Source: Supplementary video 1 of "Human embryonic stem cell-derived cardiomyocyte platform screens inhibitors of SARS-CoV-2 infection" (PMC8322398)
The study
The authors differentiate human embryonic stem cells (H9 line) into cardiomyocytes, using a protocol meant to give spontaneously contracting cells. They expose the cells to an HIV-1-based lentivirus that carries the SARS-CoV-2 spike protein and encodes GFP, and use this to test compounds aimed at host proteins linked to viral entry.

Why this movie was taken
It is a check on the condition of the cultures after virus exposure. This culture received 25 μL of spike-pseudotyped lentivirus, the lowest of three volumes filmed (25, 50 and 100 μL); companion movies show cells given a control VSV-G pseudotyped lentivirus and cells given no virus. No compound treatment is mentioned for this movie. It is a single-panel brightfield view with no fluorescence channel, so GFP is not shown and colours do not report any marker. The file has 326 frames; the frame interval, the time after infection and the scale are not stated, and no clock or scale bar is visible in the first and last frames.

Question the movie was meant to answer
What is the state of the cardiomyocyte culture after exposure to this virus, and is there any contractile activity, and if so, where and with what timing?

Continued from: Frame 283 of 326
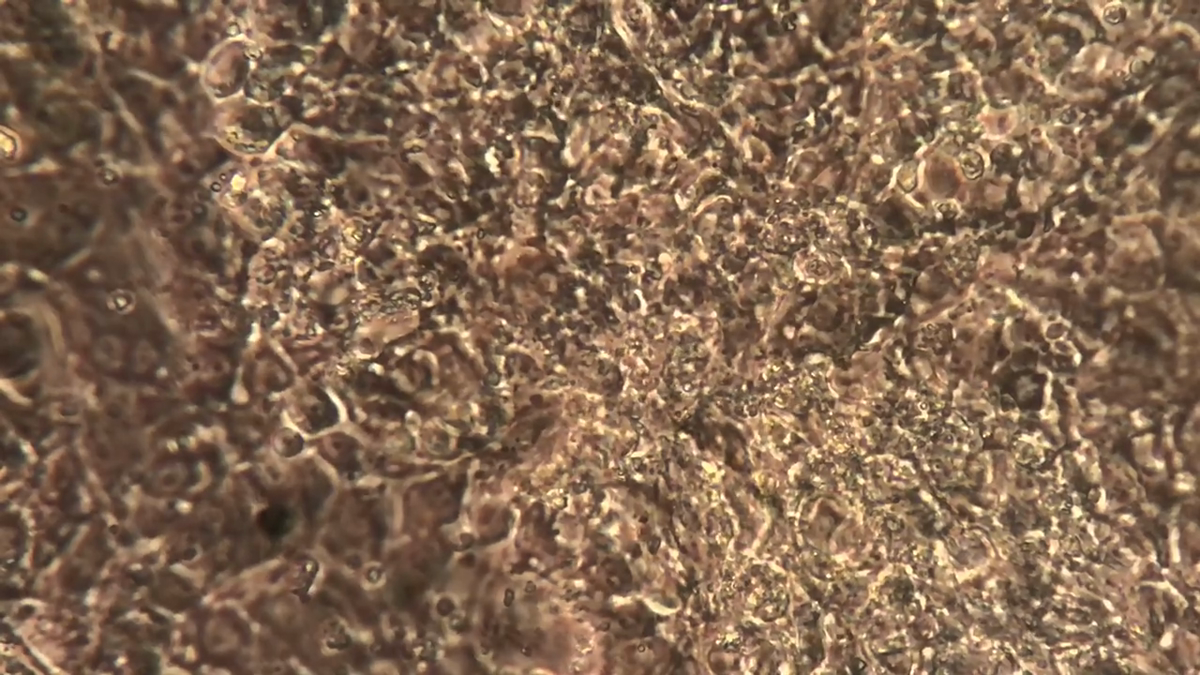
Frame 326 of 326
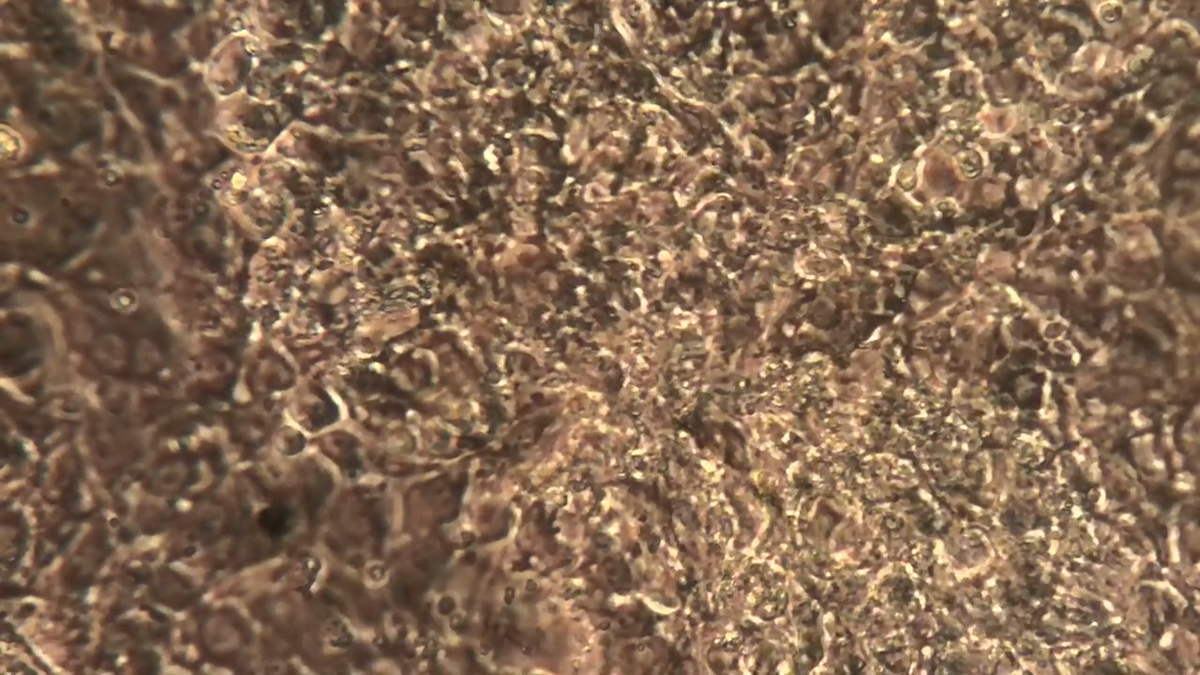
The culture ends the movie still beating, attached and crowded. Four to five further cycles pass; in the last, margin and patch interior are farthest apart around frame 320 and draw together again by about frame 324. The excursion is as large as early in the movie, and the interval has stayed near 9.4 frames, varying by only about 2% from beat to beat. The myocytes thus keep a stable pacemaker and working contraction for as long as they are watched.

Features at opposite edges of the field have crept inward, but by the same 0.7 to 0.8% in both directions across the field. A dark out-of-focus spot that belongs to the optics creeps inward too, so this is an image-scale change and not tissue compaction. Fine detail blurs abruptly in the last two frames, probably from compression, and should not be read as a twitch or lysis.

Contacts persist without clear new rounding or detachment, so no acute structural decline is visible.

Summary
H9-derived cardiomyocytes normally beat when depolarisation admits calcium, the sarcoplasmic reticulum releases more and sarcomeres shorten, with gap junctions spreading excitation. Here the sheet beats throughout, from the first ten frames to the last. The interval is about 9.4 frames (beat-to-beat variation about 2%), giving some 34 cycles, and excursion does not fade. The movement is small, typically about 7% of a nucleus width, but reaches the thin cells, the margin and the dense patch alike. The stretch between the margin and the spindle-like cell inside the patch changes length by about 2% per beat.

Different regions move in different directions and at staggered times, while the optical dark spot hardly oscillates; stage vibration or video encoding would not do this. The slow convergence of opposite edges is a separate matter: an even 0.7 to 0.8% change in image scale, not tissue compaction. The sheet stays attached and crowded, with no clear new rounding, gaps or detachment.

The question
The movie answers most of it. After spike-pseudotyped virus, the culture is attached and contracts rhythmically across the whole field (for example, shortest around frame 60, longest around 65, with the same sequence around 220 and 226). The sheet shows one shared interval, no missed beats and no decline. The frame interval is unknown, so there is no rate per minute, and displacement does not show which cells generate force or where the beat starts.

The companion movies beat too. The uninfected field has an interval of about 10.6 frames and a similar typical excursion; the VSV-G field about 9.9 frames, and the 50 and 100 μL spike fields 9.4 and 9.3 frames, all three with larger excursions. So the small movement here is not evidence of viral harm, and no loss of beating with virus volume is seen. With one field per condition and unknown frame intervals, the differences in interval cannot be assigned to virus. GFP is not shown, so infection itself is not tested here.

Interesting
First, the beat is very regular. Uninfected stem-cell clusters in other work beat at 0.74 to 1.85 Hz with about 2% interval variation (PMC6773847), whereas cardiomyocytes made to express spike fuse into syncytia, and most of those then beat erratically (PMC9994677). The regularity here suggests no such disturbance in this field, perhaps because lentiviral particles carry spike in without making the cell produce it. Confidence in the regularity is high, in the explanation low. Longer recordings with GFP and nuclear staining would test it.

Second, the interval raises a timing puzzle. At 30 frames per second, 9.4 frames would mean about 190 beats per minute, well above that published range; the uninfected field would also be fast, at about 170. A shared culture property or a playback rate different from the true frame rate is therefore more likely than virus-induced tachyarrhythmia. Confidence is moderate; the original recording rate would settle it.

Third, the thin edge and margin step inward about two frames, or a fifth of a cycle, before the upper-middle patch makes its fastest movement. This could be excitation reaching regions in turn, or elastic recoil of tissue pulled by its neighbours. Confidence in the lag is moderate to high, in either cause low. Calcium or voltage imaging with troponin staining would separate active from passive regions.

